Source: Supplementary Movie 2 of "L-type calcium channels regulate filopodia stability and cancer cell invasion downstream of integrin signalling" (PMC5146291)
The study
The authors work with cultured cancer cells, mainly human breast and mouse pancreatic lines, and ask whether L-type calcium channels have a role in filopodia (thin finger-like protrusions) and in cell migration and invasion.

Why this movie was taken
It tests the response to a drug, BAY K8644 (1 μM), sold as an L-type calcium channel activator. The cells are mouse pancreatic ductal adenocarcinoma (PDAC) cells carrying mutant p53 (R172H), adhering to fibronectin. They transiently express the GFP-based calcium sensor GCaMP6s (shown in grey, brighter when calcium rises). Single panel, live TIRF microscopy with a 63x objective, so mainly the cell surface next to the glass is imaged. One picture every 10 s; the printed clock runs from 0 to 700 s. The drug is added during filming; the label "Bay k8644" is absent in the first frame and present in the last, and the exact time of addition is not stated in the text. No scale bar is visible in the first and last frames.

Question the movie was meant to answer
Does the calcium signal in these cells change after the drug is added, and if so, when, where and for how long?

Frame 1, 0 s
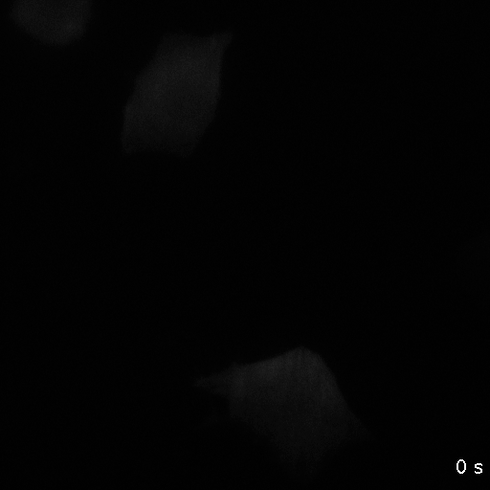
These pancreatic cancer cells spend energy keeping cytosolic calcium near 100 nM, as animal cells generally do, by pumping it out across the plasma membrane and into the endoplasmic reticulum against a roughly ten-thousand-fold gradient from outside. Any opened channel therefore gives a fast inward signal. L-type channels normally open when the membrane depolarises; BAY K8644, a dihydropyridine, is known from excitable cells to prolong their openings rather than force them open at rest. Whether it raises calcium in non-excitable carcinoma cells, which may sit at a fairly depolarised potential, is what the experiment probes. Calcium entering near the membrane could act on calpain, myosin and the integrin adhesions that hold the cells to fibronectin.

Before the drug, the three visible cells appear to be at rest: GCaMP6s is dim and almost even across each footprint, with no bright spots or edge flashes. The lower cell is spread into an angular shape with a tapering protrusion, which suggests anchorage at its corners, and its slightly brighter upper margin is as likely to reflect closer contact with the glass under TIRF as higher calcium. Dimness also depends on how much sensor each cell expresses, so each cell must serve as its own baseline.

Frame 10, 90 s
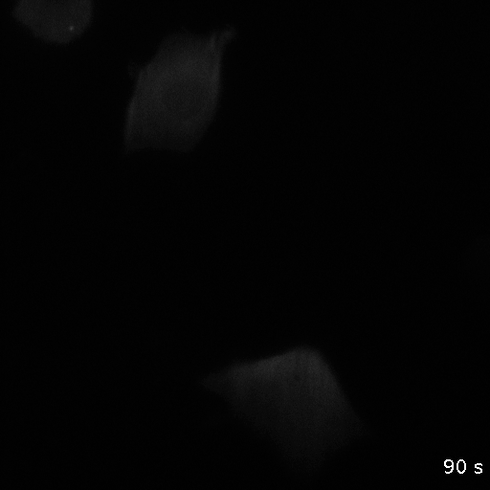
The cells still hold their cytosolic calcium low, with extrusion and store uptake apparently matching leak. No "Bay k8644" label has appeared by 90 s, so this is probably still the undrugged baseline. GCaMP6s shows no flash or wave at this 10 s sampling. The middle cell brightens slightly and gradually, and a darker, rounded area emerges inside it, probably the nucleus, from which this sensor is largely excluded. A small calcium rise could do this, but so could a focus or illumination-depth shift, which the softer outline of the lower cell favours.

The partly visible cell gains a small bright spot, clear by 60 s and still there at 90 s. Channel-level calcium puffs typically last under a second or so, so a vesicle or sensor aggregate near the membrane is likelier, though repeated local entry is possible. The middle cell also pushes out a faint small protrusion from its flank by 80 s, so its edge can remodel without any large calcium rise.

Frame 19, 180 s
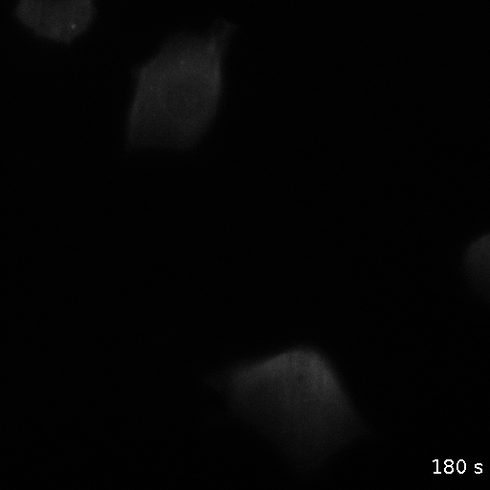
Calcium is very probably rising in one previously dark cell before any drug label has appeared. The fourth cell, at the edge of the field, is barely detectable until 150 s; GCaMP6s then brightens first along its upper margin at 160 and 170 s and fills the visible footprint by 180 s, when it is more than tenfold above its earlier level. Neither crawling nor a uniform change in illumination depth would give that spread from one side, so a wave of store release or local entry crossing the cell is the likelier cause, although flattening onto the glass could add to it. The lower cell also brightens by about a third at 180 s, mostly toward its rounded upper corner, but its outline is soft, so focus could explain that.

The middle cell has a small local event of its own: the flank below its upper corner protrusion brightens by about a quarter at 110 and 120 s and relaxes by 130 s, while the lower cell stays level. These cells can therefore raise calcium without the drug, perhaps by store release or brief channel opening. The partly visible cell's bright spot persists for over a minute, which strengthens the case for a vesicle or sensor aggregate over a calcium puff.

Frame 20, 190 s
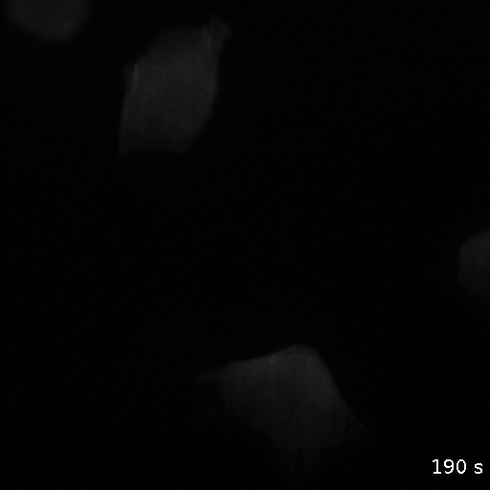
The fourth cell keeps its calcium raised while its neighbours show no new rise. GCaMP6s dims in the first, middle and lower cells by roughly 15 to 35%, and the lower cell sharpens while the partly visible cell blurs, so the focus or TIRF depth has stepped, perhaps as drug was being added, although no label has appeared. A sideways shift shared by the cells does not mark that moment, because shifts of similar size occur between earlier frames. The lost corner brightening in the lower cell is therefore weak evidence for calcium falling.

The fourth cell dims no more than its neighbours and is still about ten times brighter than before 150 s. A brightening that survives the refocus is hard to call optical, which supports a real calcium rise in this cell before the drug. The partly visible cell's spot is lost in the blur, so its fate is unknown. The middle cell now shows bright lines at its upper corners, probably membrane folds or thickened margins, and a concave lower edge, the shape expected of cortex under tension between two anchored corners.

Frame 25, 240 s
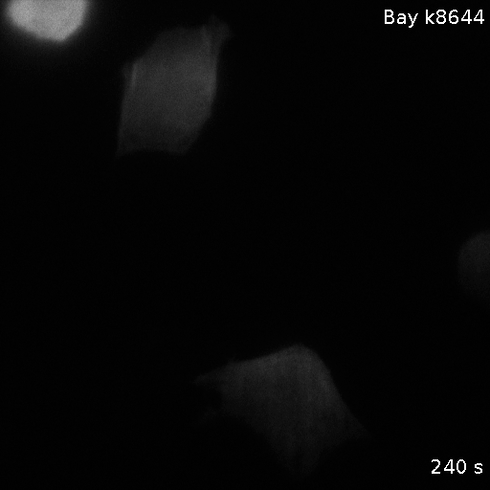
Calcium now rises steeply in one cell and begins to rise in another, soon after the BAY K8644 label appears at 200 s. The fourth cell moves first: its pre-drug signal halves between 180 and 210 s, then climbs by about 60% at 220 s while the middle cell hardly changes, and stays raised. The partly visible cell is near baseline at 220 s, more than doubles at 230 s and is about sevenfold up by 240 s. GCaMP6s fills its visible footprint almost evenly, so calcium has spread through the cytosol under the membrane, and 10 s sampling cannot show where it entered. The middle cell follows modestly, by about half at 240 s, including on the side away from its bright neighbour, which argues against mere glare. The lower cell changes little, so a shared focus shift is unlikely.

A lag of 20 to 30 s is probably drug mixing and arrival, then entry outpacing extrusion, perhaps amplified by store release. The uneven responses may reflect differing channel number, membrane potential or sensor level. Timing fits L-type channel opening, but the fourth cell was already active before the label, and mechanical disturbance from the addition remains possible; the refocus at 190 s fits such handling.

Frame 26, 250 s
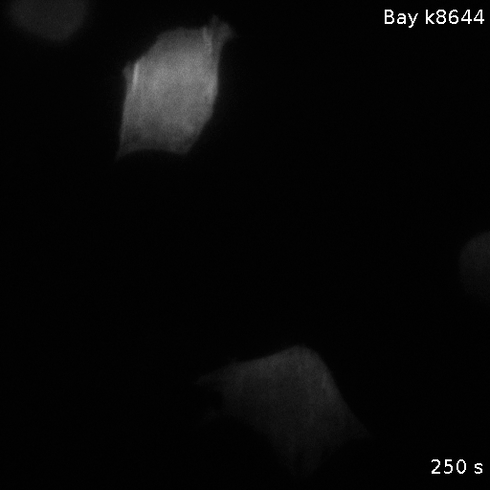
The partly visible cell ends its calcium spike within 10 s, while the middle cell's rise accelerates. GCaMP6s falls to near baseline in the first cell and rises about 2.6-fold in the middle one. These opposite changes rule out a shared focus or illumination shift, and they settle that the middle cell's earlier brightening was not glare from its neighbour.

In the first cell, entry or release must have largely stopped, letting plasma-membrane and endoplasmic-reticulum pumps clear the calcium. Because BAY K8644 is presumably still present, this looks less like steady leak through held-open channels than a self-terminating spike, perhaps from channel inactivation, membrane repolarisation or a brief store release.

The middle cell brightens across its whole footprint, less along its concave lower margin, which may be thin or poorly apposed to the glass. The staggered peaks suggest each cell reaches threshold separately, though a diffusible signal such as ATP from the neighbour is possible. The fourth cell does not spike but stays on the raised level it regained at 220 s, so one cell can hold calcium up while another clears it. The lower cell remains close to baseline.

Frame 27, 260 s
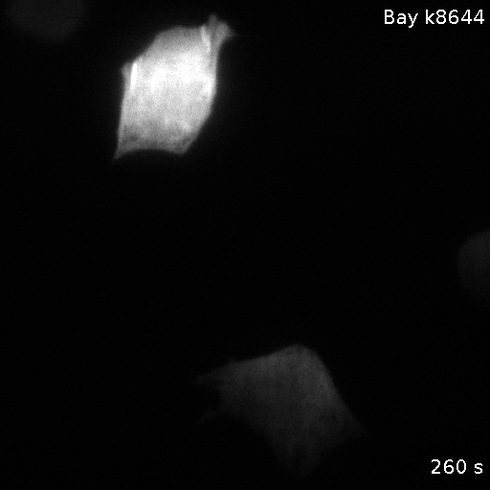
Calcium keeps climbing in the middle cell, about 60 s after the drug label appeared, so entry or store release still outpaces the pumps. GCaMP6s roughly doubles again, so this rise is more drawn out than the first cell's brief spike. Because the sensor binds calcium cooperatively (PMC5138832), the calcium rise may be smaller than the brightness gain, and near-white areas may hide further increase.

The corner protrusions and the concave margin brighten along with the cell body in much the same pattern as before. Calcium is therefore raised throughout the footprint, and the brighter folds and dimmer margin probably reflect local thickness or glass contact, not entry sites. The brightness also reveals a faint, thin process, possibly a filopodium or retraction fibre, running out from the upper corner protrusion. The cell's outline barely changes, so no contraction or retraction accompanies the rise yet.

The first cell dims further, consistent with continued clearance. The lower cell brightens by about a third, which is probably the start of a calcium rise, although a focus change could contribute. The fourth cell holds its raised level, so the four cells are at four different stages.

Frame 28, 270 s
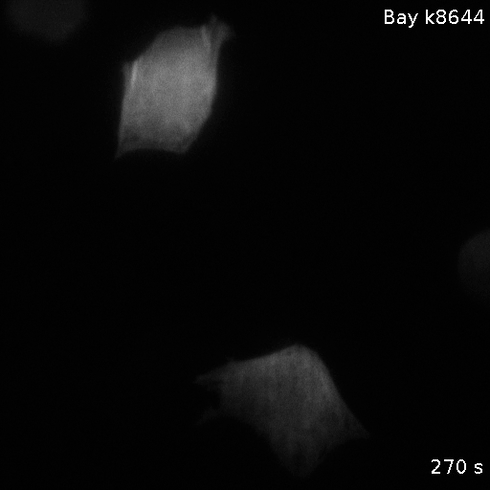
The middle cell has passed its calcium peak and is now clearing the load: removal by pumps exceeds entry plus release, although the drug is presumably still present. GCaMP6s falls to roughly half within 10 s across the whole footprint, folds and corners included, yet stays well above baseline. Clearance is therefore less complete than in the first cell, which returned almost to rest in one interval. The sensor releases calcium within a few seconds at most, so the remaining signal probably reflects calcium still raised, through residual entry or a larger load. A second self-ending rise strengthens the case against steady leak through held-open channels, but does not separate channel inactivation from store release.

The lower cell continues the response it began by 260 s: its footprint brightens by a further 40%, out to the tapering tip, while the middle cell dims, so a calcium rise is likelier than a focus change. The fourth cell still holds the raised level it has kept for about 50 s, a plateau quite unlike its neighbours' spikes. No outline retracts.

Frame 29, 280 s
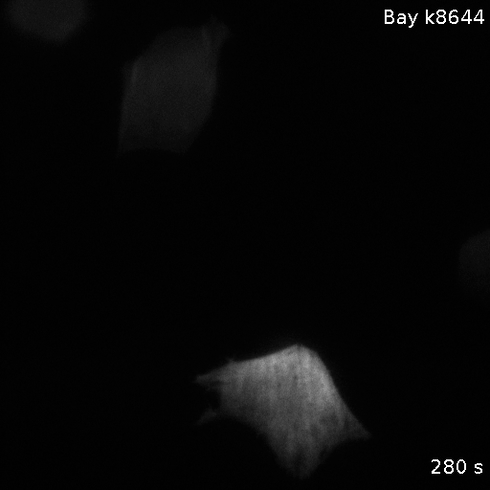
The lower cell now mounts its main calcium rise, about 80 s after the drug label appeared, while the middle cell finishes clearing its load. GCaMP6s more than doubles across the lower cell out to its protrusions, confirming that the modest brightening at 260 and 270 s was the onset; a focus change could hardly do this with the outline so steady. Darker streaks along its length probably mark stress fibres or thin, poorly apposed regions that hold less sensor, rather than low-calcium zones.

The middle cell drops severalfold to near baseline, so its incomplete clearance at 270 s was mid-decay and need not imply lasting entry. Pumps restored it within about 20 s of its brightest frame, although cooperative binding makes the sensor dim faster than calcium falls.

The fourth cell starts to clear as well, losing about a third of its signal after some 50 s on a plateau. Three cells have now spiked in turn without visible contact. Separate thresholds or uneven drug arrival could explain that, and a diffusible signal remains possible. No outline retracts.

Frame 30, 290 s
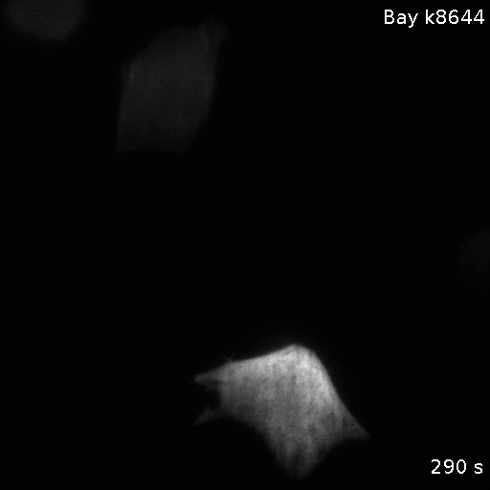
The lower cell keeps gaining calcium, but more slowly: entry or release still exceeds removal, though the two are probably nearing balance. After more than doubling in the previous interval, its GCaMP6s signal rises by about 40%, out into the protrusions. The middle cell changes by only a few per cent, so a shared illumination change does not explain the gain. Slowing could also mean the sensor is approaching saturation, so this need not be the calcium peak.

The rounded upper corner and adjoining margin remain brightest. That region also looked brighter before the drug, so thickness or glass contact explains it more simply than local channel entry. The dark streaks largely persist as the cell brightens, supporting a structural origin.

The middle cell has reached rest, and neither it nor the first cell starts a second spike. The fourth cell keeps clearing, losing more than a third of its remaining signal, so its decay takes tens of seconds. The lower cell keeps its anchored corners, so about 20 s of strongly raised calcium has caused no visible retraction.

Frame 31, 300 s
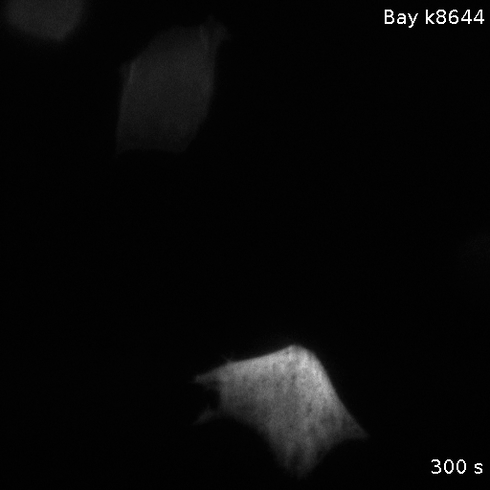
The lower cell has probably just passed its calcium peak, about 100 s after the drug label appeared: removal now slightly exceeds entry plus release. Its GCaMP6s signal falls by about an eighth, fairly evenly from body to protrusions, while the middle cell brightens slightly, so dimming of the illumination is unlikely. A slight focus change could contribute, because fine detail inside the lower cell looks crisper. The slowing seen at 290 s therefore looks more like an approach to balance than sensor saturation alone.

This crest is broader than in the first two cells, whose signals at least halved within 10 s of their brightest frames. Slower clearance or continuing entry could explain that, but one interval cannot separate them.

Some of the dark streaks now resolve into small spots, so vesicles or other organelles that exclude the sensor probably contribute. The first cell may be starting a second rise: its footprint brightens by about half, far more than the middle cell's. The fourth cell is nearly back to its resting dimness, and the lower cell's anchored corners hold.

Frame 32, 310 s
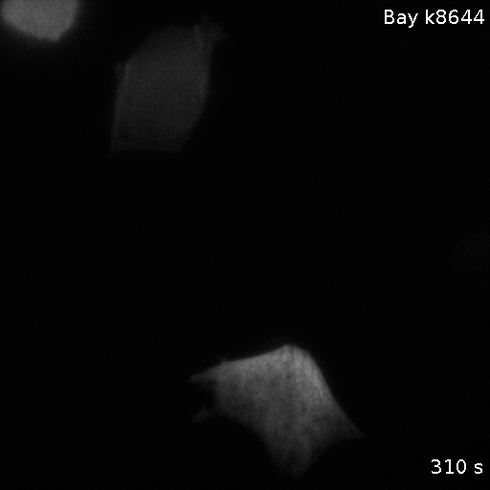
The first cell's second calcium rise is now clear, about 70 s after its first spike peaked, while the lower cell starts clearing its load in earnest. In the partly visible cell, GCaMP6s nearly triples across the footprint in 10 s, building on the smaller gain at 300 s. The middle cell changes little and the lower one dims, so a shared illumination change is unlikely. This cell can repeat its spike: the first did not exhaust its stores or permanently inactivate its channels. Recovery of channels from inactivation or refilling of the endoplasmic reticulum could set the interval, and a repeat this late is harder to blame on the disturbance of adding the drug. So far it reaches only about half the brightness of the first.

The lower cell loses roughly a third of its signal from body to protrusions, confirming that its peak has passed. Its decline is slower than the middle cell's, consistent with weaker pumping or lingering entry. Its outline holds, and the fourth cell is almost back at rest.

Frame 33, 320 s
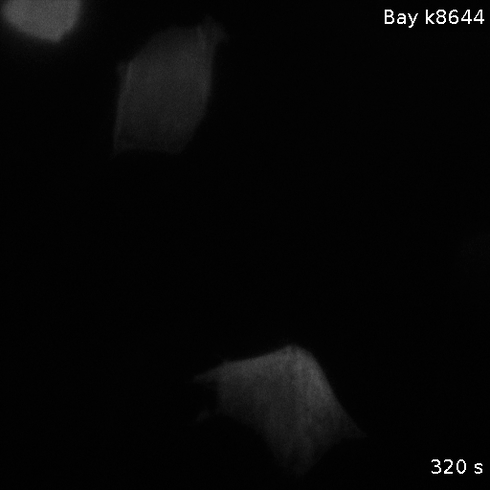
The lower cell keeps clearing its calcium, while the first cell's second rise stalls at a raised level, where entry or release roughly balances removal. GCaMP6s falls by somewhat less than half in the lower cell, from body to protrusions, a slightly larger fractional loss than in the previous interval. About 30 s after its brightest frame the cell is still not back to its resting dimness, which the middle cell reached in about 20 s, so slower pumping or fading residual entry remains likely. Its small dark spots blur, pointing to a focus change that could add to the dimming, but the middle cell brightens slightly rather than dimming.

The first cell holds nearly the same brightness as at 310 s, so its second rise is real rather than a one-frame flicker. At 10 s sampling this could be a plateau, or two points either side of a missed peak. The lower cell's corners hold, with no retraction, and the fourth is near rest.

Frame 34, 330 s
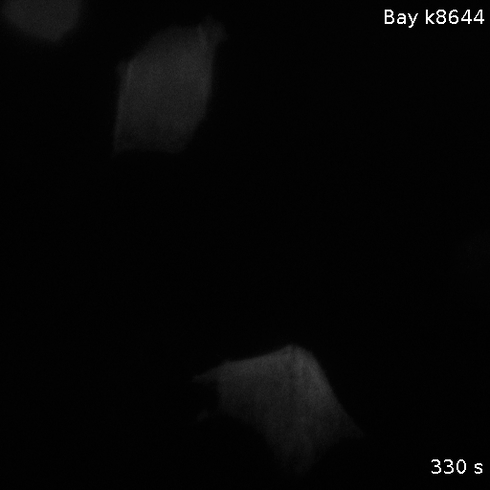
The first cell ends its second calcium rise as abruptly as its first: entry or release has largely stopped and the pumps clear the load within one interval. GCaMP6s, held up at 310 and 320 s, falls by more than half across the cell's visible footprint to near its resting dimness, while the middle cell barely changes, so dimmer illumination is not the cause. The level stretch at 320 s was therefore part of a brief transient, not a lasting plateau, though a peak between frames could have been missed. Two self-ending rises in one cell, with the drug presumably still present, favour a resettable cycle, such as channel inactivation and recovery or store release and refilling, over steady leak.

The lower cell clears more gradually, losing roughly a quarter of its signal. This smaller step fits the tail of its decay. Its rounded corner stays brightest, as before the drug, and its outline holds. The fourth cell remains quiet.

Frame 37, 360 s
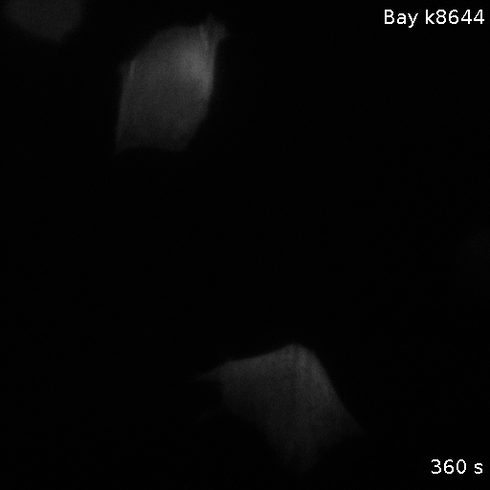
The middle cell raises calcium again, about 100 s after its first spike peaked, and this time the rise is visibly local. GCaMP6s brightens faintly along the flank below its upper corner protrusion by 340 and 350 s, then nearly doubles there at 360 s, with a gain of only about a third in the cell body and less near the concave margin. Free spread would even this out within seconds, so the frame either catches a wave just starting or shows a source still outpacing diffusion and uptake; the fainter signal in the two earlier frames favours the latter. Clustered channels or nearby endoplasmic reticulum could supply it, and TIRF cannot separate them. Closer glass contact might add brightness locally. The same flank brightened weakly at 110 to 120 s, before the drug, so this looks like an existing site of calcium activity that now fires harder, not one the drug created. The site lies on the side away from the first cell, which weakens the idea of a signal diffusing from that neighbour.

The lower cell dims slowly through the tail of its clearance, and the first cell stays near rest, so each follows its own timing. The middle cell's outline holds.

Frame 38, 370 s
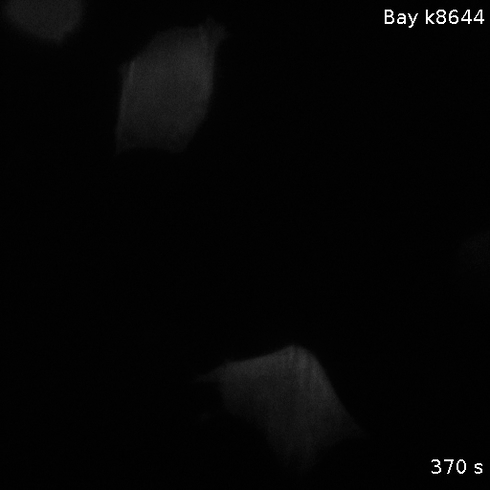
The middle cell shuts off its local calcium source, and the event ends without becoming a second cell-wide spike like its first. GCaMP6s loses the bright patch on the flank below the upper corner protrusion within 10 s, and the weaker gain elsewhere fades too, leaving an almost even, near-resting footprint. The lower cell dims only slightly and the first brightens slightly, so dimmer illumination is not the cause.

The first spike took about 30 s to build and 20 s to clear, so a peak of that size is unlikely to have fallen between these frames. The local source probably closed before calcium could recruit release across the cell, letting diffusion and pumps disperse it. Channel inactivation or local store emptying could explain that. The outline holds, and although the fourth cell is marginally clearer, that is too small to call a response.

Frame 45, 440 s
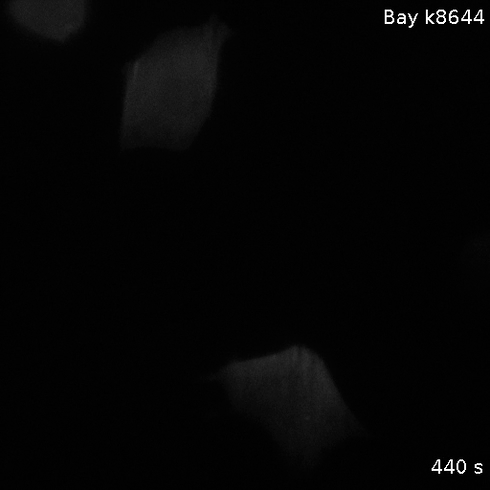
No cell repeats a large spike in this 70 s stretch, but the first cell keeps producing small rises. GCaMP6s across its footprint peaks at 380 s, about 45% above its level at 350 s, and again at 430 s, about 70% above 400 s, while the middle and lower cells hold nearly steady and its own edge gets no sharper. Small calcium transients are therefore likelier than a focus change. Following the two large spikes at 240 and 310 s, they suggest a source that still fires every 50 to 70 s but releases far less, perhaps through lasting channel inactivation or partly emptied stores. The middle cell stays dim and even, with no return of the local flank signal.

The lower cell fades slightly as its clearance ends, but its outline no longer fully holds. Its tapering protrusion narrows from a wedge toward a thin fibre by 440 s, and a smaller protrusion below it fades. Retraction more than a minute after its calcium peak would fit calcium acting through myosin or calpain on adhesions, but thinning or lifting off the glass would look the same. The fourth cell fades rather than responds.

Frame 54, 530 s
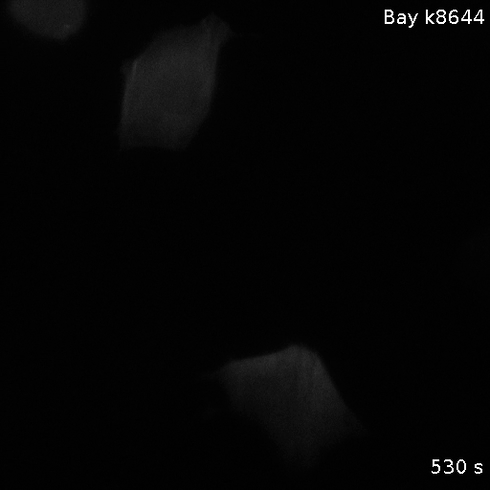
The cells keep calcium near rest for another 90 s, so about 330 s after the drug label appeared, pumps still balance leak and no new large spike is seen. GCaMP6s stays dim and nearly even in the middle and first cells, and the lower cell changes little, with softer streaks that fit a small focus change. The large responses so far are therefore a cluster of transients in the first three minutes, not a sustained rise; channel inactivation, partly emptied stores or fading of an addition-related stimulus could each explain the quiet.

The middle cell meanwhile remodels its edge: its upper corner protrusion broadens, and the faint, thin process beside it, glimpsed when the cell was bright at 260 s, becomes visible at resting brightness by 530 s. It was thus present much earlier, and is more likely a persisting filopodium or retraction fibre than a new one. Similar remodelling occurred before the drug. The lower cell's tapering protrusion is reduced to a short, thin remnant, so its retraction or lifting continues at near-resting calcium. The first cell shows a small spot near its margin while its footprint stays dim, more like a vesicle or sensor aggregate than calcium entry.

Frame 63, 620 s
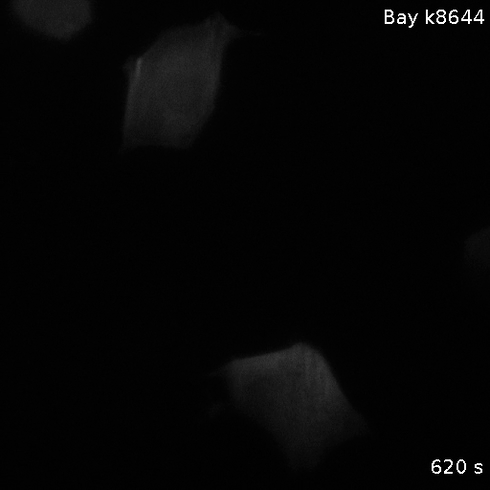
The cells still show no repeat of the large calcium spikes, so about 420 s after the drug label appeared, removal nearly balances entry in the three cells that spiked. The first cell has a further small rise, up by about a quarter at 590 to 600 s and gone by 610 s. The fourth cell is starting a rise: barely detectable at 600 s, its upper part is distinct at 620 s while its lower part is still dim. It showed the same upper-margin start at 170 s, before the drug, which suggests a preferred initiation site, and means this is not evidence of a delayed drug response. The lower cell has brightened by over a third since 530 s and the middle cell by about a tenth, slowly and with crisper streaks and folds, so tilt or TIRF depth may be changing.

The middle cell keeps the thin process beside its upper corner, now clearer, which supports a filopodium or retraction fibre that persists at near-resting calcium. The lower cell's flank facing away from the fourth cell looks more concave where its tapering protrusion has shrunk, while the smaller protrusion below it regains signal, so that edge is probably remodelling rather than simply withdrawing.

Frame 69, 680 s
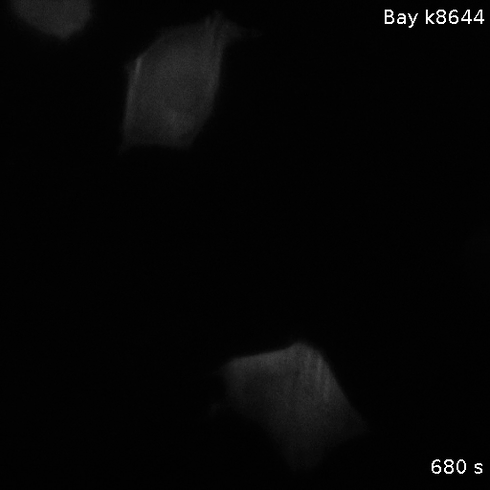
The fourth cell raises its calcium again and clears it, about 420 to 460 s after the label appeared. GCaMP6s, just visible at 620 s, nearly triples by 630 s as the signal spreads from its upper part across the visible footprint, holds at 640 s, falls by about three-quarters at 650 s and is back at rest from 660 s. The middle and lower cells hold nearly steady, so this is very probably a real transient and not the tilt or depth change I allowed for at 620 s. It clears within about 20 s, like its neighbours' spikes, whereas this cell's own earlier elevation, around drug addition, lasted over 100 s.

The same cell rose in much the same way at 160 to 180 s, so it can fire without the drug, and this late event cannot be credited to BAY K8644 alone.

The first cell fluctuates by up to 40% at 630 to 670 s, continuing its small rises. The middle cell brightens by about a quarter beside its concave margin at 680 s while its far flank hardly changes, possibly another small local calcium event, though closer glass contact could do the same. The lower cell's ridges sharpen near its rounded corner, perhaps folds or aligned stress fibres.

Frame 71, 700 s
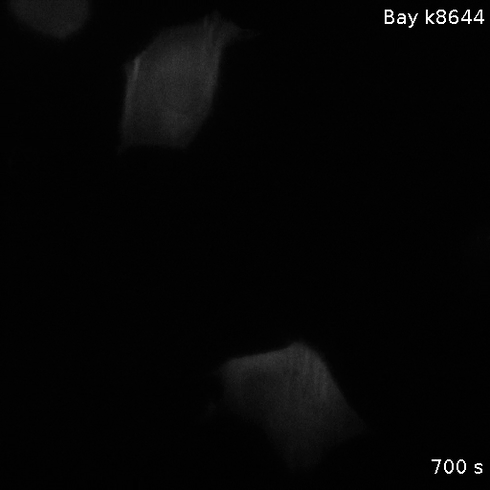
The cells end the movie with calcium near rest, about 500 s after the drug label appeared. GCaMP6s shows no new rise in the middle or lower cell and no repeat in the fourth. The first cell falls by about a third from 680 s as its latest small rise ends. The middle cell's upper corner has broadened along the base of its thin process into a tapering wedge, so cytoplasm has probably advanced along it, while the lower cell's tapering protrusion is almost gone.

Over the whole movie, the first, middle and lower cells raised calcium strongly across their footprints between 230 and 330 s, each on its own schedule; the first did so twice, then only weakly. The fourth rose before the label, again at 220 s just after it, and once more near 630 s. The middle cell's local event at 360 s had a weak forerunner at 120 s. The clustering and size of the spikes support a drug effect, probably intermittent channel opening with or without store release, added to cells that already show some activity. It does not prove that L-type channels carried the calcium: the baseline is short, and this movie includes no vehicle, channel-blocker or calcium-free control.

